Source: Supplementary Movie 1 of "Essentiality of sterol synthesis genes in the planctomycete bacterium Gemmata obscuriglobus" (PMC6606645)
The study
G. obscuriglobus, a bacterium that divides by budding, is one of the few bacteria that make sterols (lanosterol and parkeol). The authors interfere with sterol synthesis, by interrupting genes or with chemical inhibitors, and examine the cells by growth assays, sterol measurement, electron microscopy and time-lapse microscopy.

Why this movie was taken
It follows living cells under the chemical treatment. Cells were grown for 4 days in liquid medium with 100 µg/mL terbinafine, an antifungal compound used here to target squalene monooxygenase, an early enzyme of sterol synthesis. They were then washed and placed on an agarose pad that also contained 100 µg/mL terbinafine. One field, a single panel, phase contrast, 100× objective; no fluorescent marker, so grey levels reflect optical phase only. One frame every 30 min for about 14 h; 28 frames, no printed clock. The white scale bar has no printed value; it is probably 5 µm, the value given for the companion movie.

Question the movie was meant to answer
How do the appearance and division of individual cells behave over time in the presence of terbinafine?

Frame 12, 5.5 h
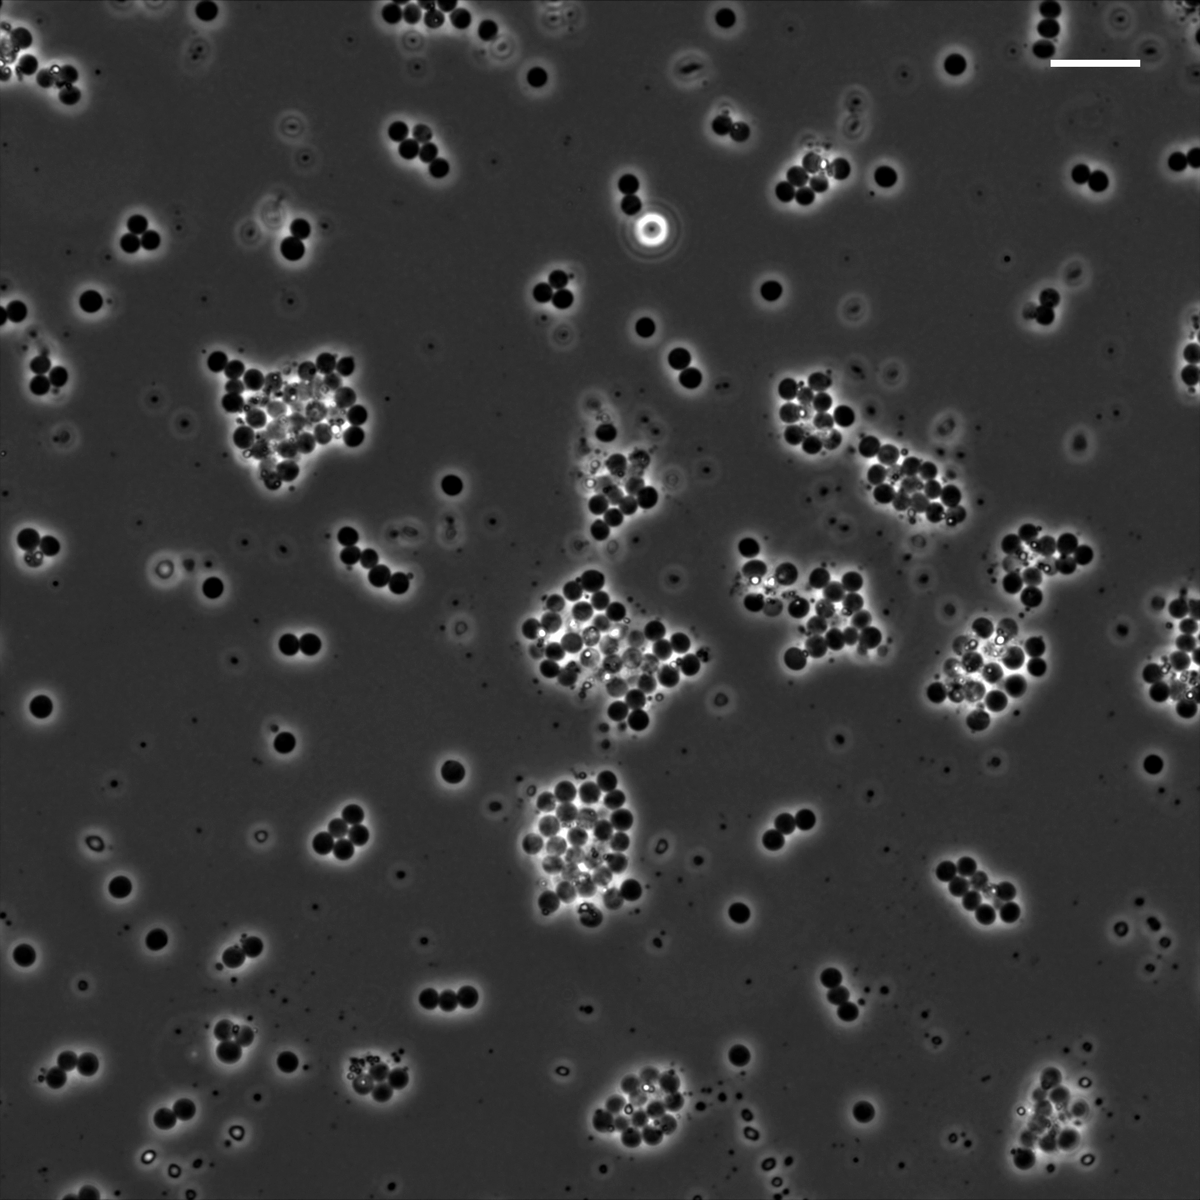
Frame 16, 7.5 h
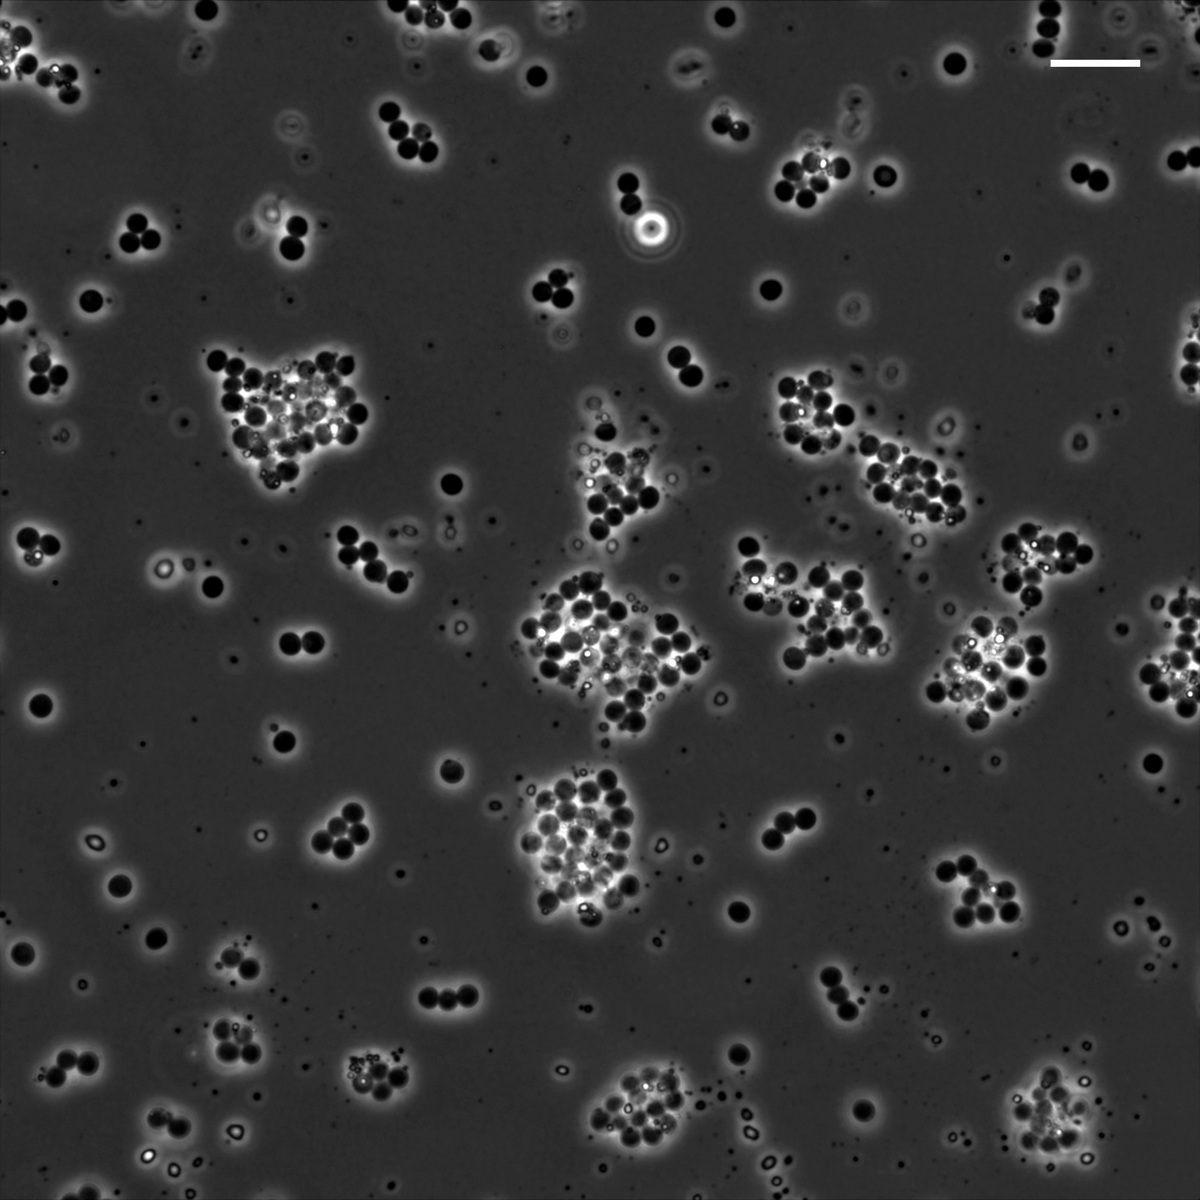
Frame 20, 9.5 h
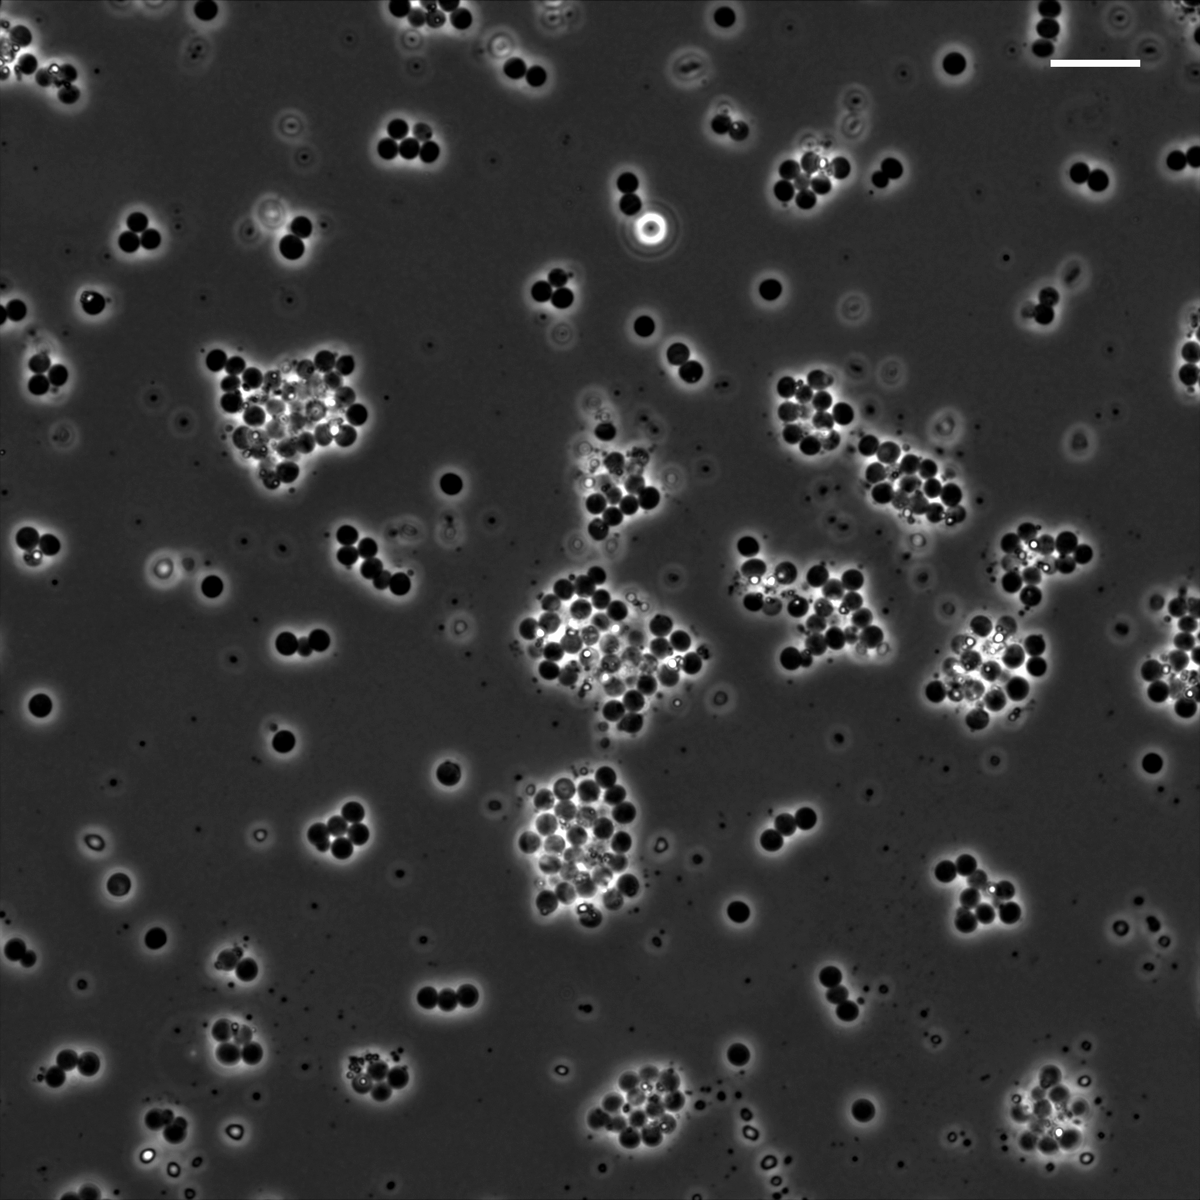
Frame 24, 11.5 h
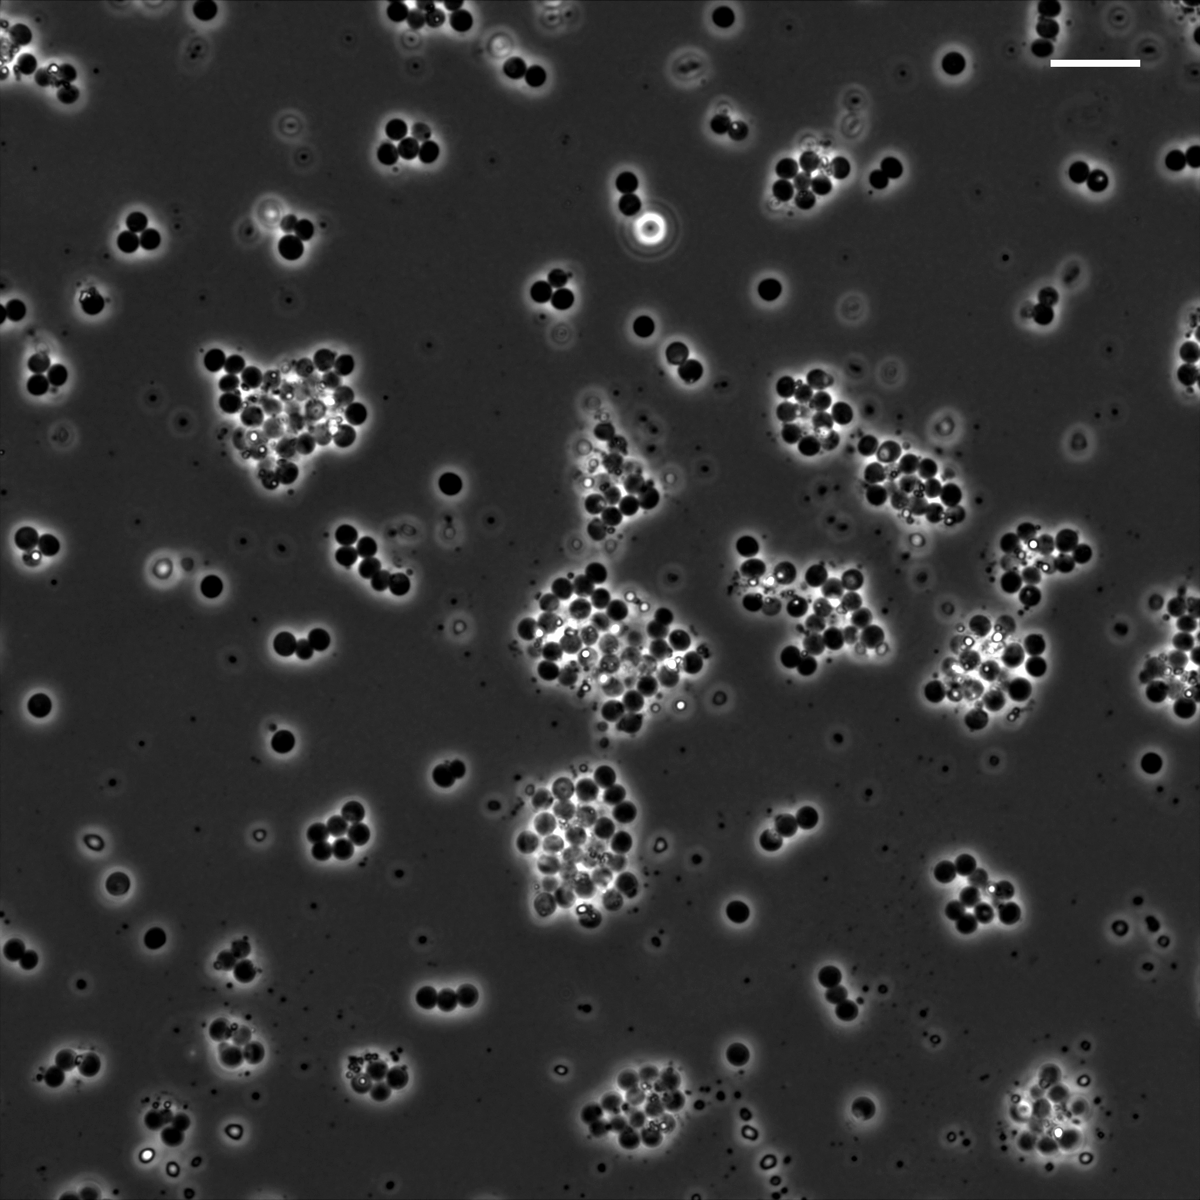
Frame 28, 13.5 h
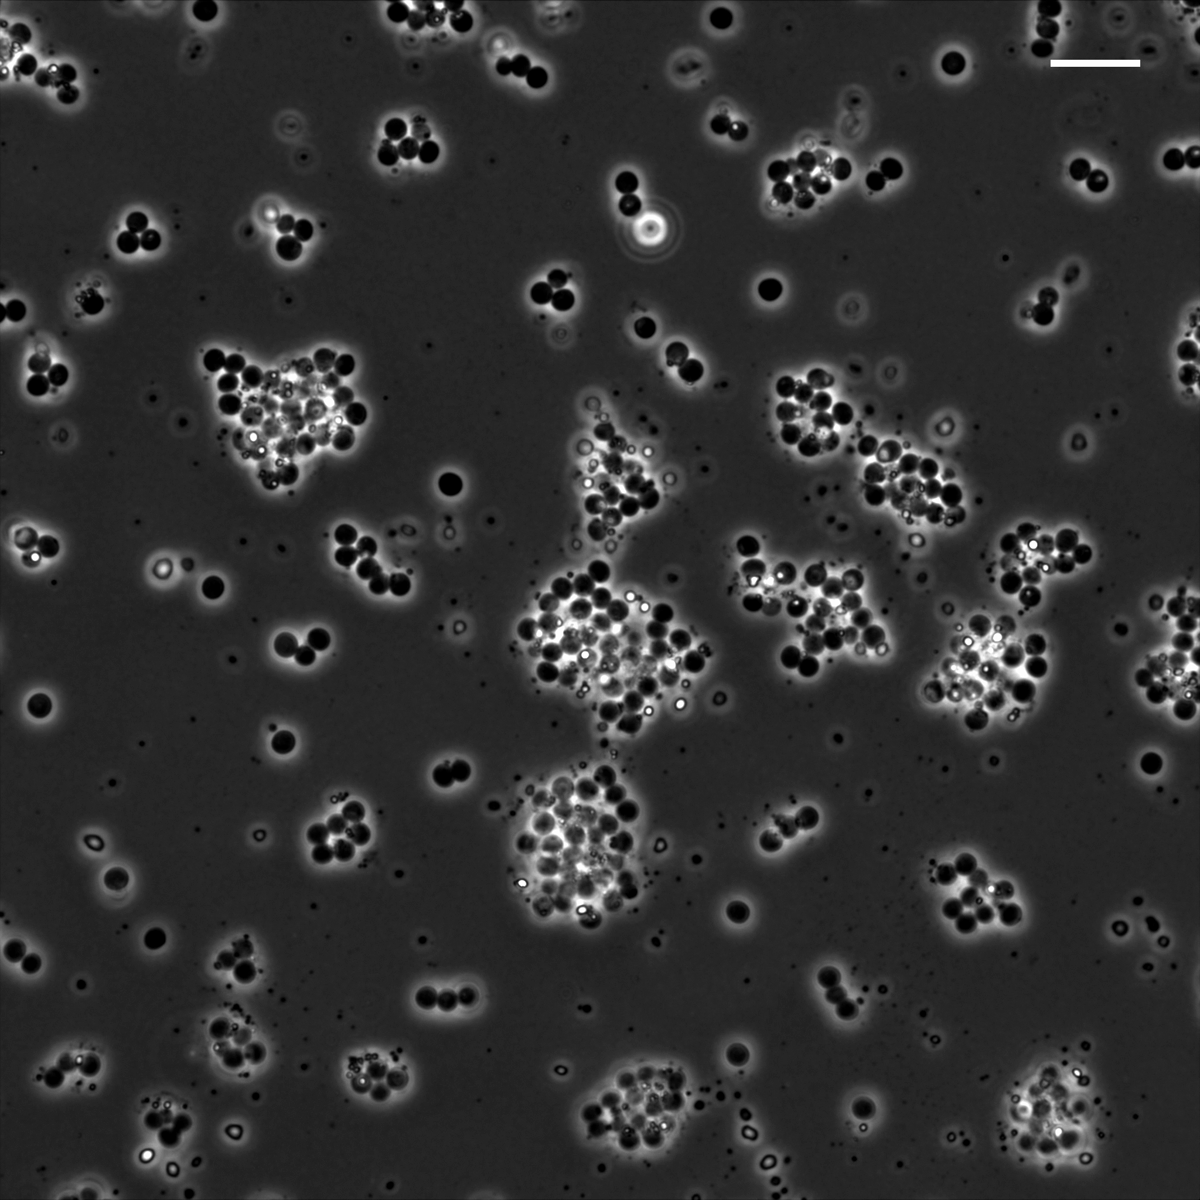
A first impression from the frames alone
Mothers with a pale disc become evenly dark when a bud appears at their rim. Seen: the upper-right cell carries an even grey centre by 7 h, which moves to the rim at 8.5 h and is replaced by a dark mother with a smaller dark body beside it. A top cell repeats the sequence at about 13 h, and the central-cluster mother looks greyer before its bud is visible at 9.5 h. Inference: a bud stacked over its mother lengthens the optical path until contrast inverts, so a pale disc can mark hidden budding rather than damage. This matters because pale interiors could otherwise be scored as drug injury and budding undercounted.

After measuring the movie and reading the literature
Some pale spots in dark bacteria are buds
In this budding bacterium, a pale patch inside a dark cell sometimes turns out to be a bud lying over or under its mother, but just as often in the drug-treated movie it is followed by debris or by no bud.

Two tests that would settle this are missing: focus stacks, and the same count in untreated cells. A third, whether a pale patch predicts a bud, was run and came out against a general rule.

Gemmata obscuriglobus divides by growing a bud. On a pad most buds lie beside the mother, but a round cell can also bud towards or away from the objective. The first reader proposed that such hidden buds appear as pale discs. This holds for some cells. In the isolated upper-right cell, black until 6 h, a central disc grows from 8 to 134 pixels over four frames while the mother does not shrink, reaching 0.95 of background. At 8.5 h the pale zone is a lens at the rim; at 9 h it is gone, and a dark bud lies beside a dark mother and keeps growing. The top cell repeats this. The central-cluster mother does not: it is evenly grey and buds sideways. Three more cells in this movie and three in the lanosterol movie show a patch and then a bud.

Counting changes the conclusion. Among 18 isolated cells in the main movie, all 3 that budded had a patch first, but 9 had a patch: 3 budded, 3 gave debris or an inclusion, 1 had neither and 2 appeared too late to judge. In the lanosterol movie only 2 of 5 budding cells had a clear patch. A patch is therefore compatible with budding, not a sign of it, and many buds come without one. Scoring was by eye, and numbers are small.

The stacking and the optics are inferred. The overlap is paler than the mother alone (19.7 against 2.6), as contrast reversal predicts. However, in the lanosterol movie the protruding bud is about as grey as the overlap, so defocus contributes.

The paper says that no cell with a phase-bright inclusion divided normally. Dim patches are probably outside its definition, because it reports no inclusions in the lanosterol movie, where such patches are visible. A bias in its plotted counts is not shown. Its Fig. 3c already displays a pale patch becoming a bud, without comment, while the failing cell of Fig. 3b also starts with a patch. Overlapping and missed buds are known from yeast imaging.

This is an ordinary optical effect and a modest scoring caution: follow pale cells over time before calling them damaged or dividing.

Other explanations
Failed or leaking bud, or inclusion: the better reading for at least 3 of 9 patch cells in the main movie. x88,y299 reached 0.76 of background at f18 and then shed bright debris. For the upper-right cell about 5%: its disc ends as a lasting, growing, dark daughter.
True phase-bright body: x1099,y182 rises to 2.6-3.9 of background from f22 with no bud by f28. Different in brightness, but the dim patches of failing and of budding cells overlap in brightness, so a threshold cannot separate them.
Defocus of a bud lying partly above the plane, without contrast reversal: about 10% for the upper-right cell, more in Movie 2. It still means a hidden bud. In Movie 2 x838,y1124 a small disc vanishes as the cell blurs at f12, with no bud.
Body arriving from elsewhere: about 3% for the upper-right cell, where nothing approaches; more for the top cell, which itself moved in.
Display drift: excluded as the main cause, since neighbours stay unchanged in the same frames.

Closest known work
Nearest: PMC6606645 (source, opened): Fig. 3c shows the sequence in one rescued cell without naming it. PMC2656463 (opened by keyword; figures not seen): phase-contrast time-lapse of normal budding in this species; passages read describe a bud at one point of the mother and mention no stacked bud or pale disc. PMC10371227 (opened by keyword): budding yeast; buds overlap mothers, move in Z and can be missed in bright field; same counting problem, other organism and optics. PMC5364506 (opened by keyword): phase-contrast halo, no stacked cells in the passages read. Left as new: naming the effect in terbinafine-treated Gemmata, and the count showing that it does not predict budding.

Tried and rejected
Rejected: pale patch as a general sign of budding (3 of 7 resolved patch cells in the main movie). Rejected: a brightness threshold to tell buds from failures (0.76 in a failing cell, 0.5-0.95 in budding ones). Rejected: central-cluster mother as a disc case. Automatic detector too strict: it found x883 but no track in Movie 2, where cases are visible. First two-circle fit failed (IoU 0.26); redone in a check. A check stopped at x115,y885 and a check failed on a script error. The automatic census peak is raised by neighbours and loses cells that move, so outcomes were read from the image strips. Literature searches gave nothing closer.

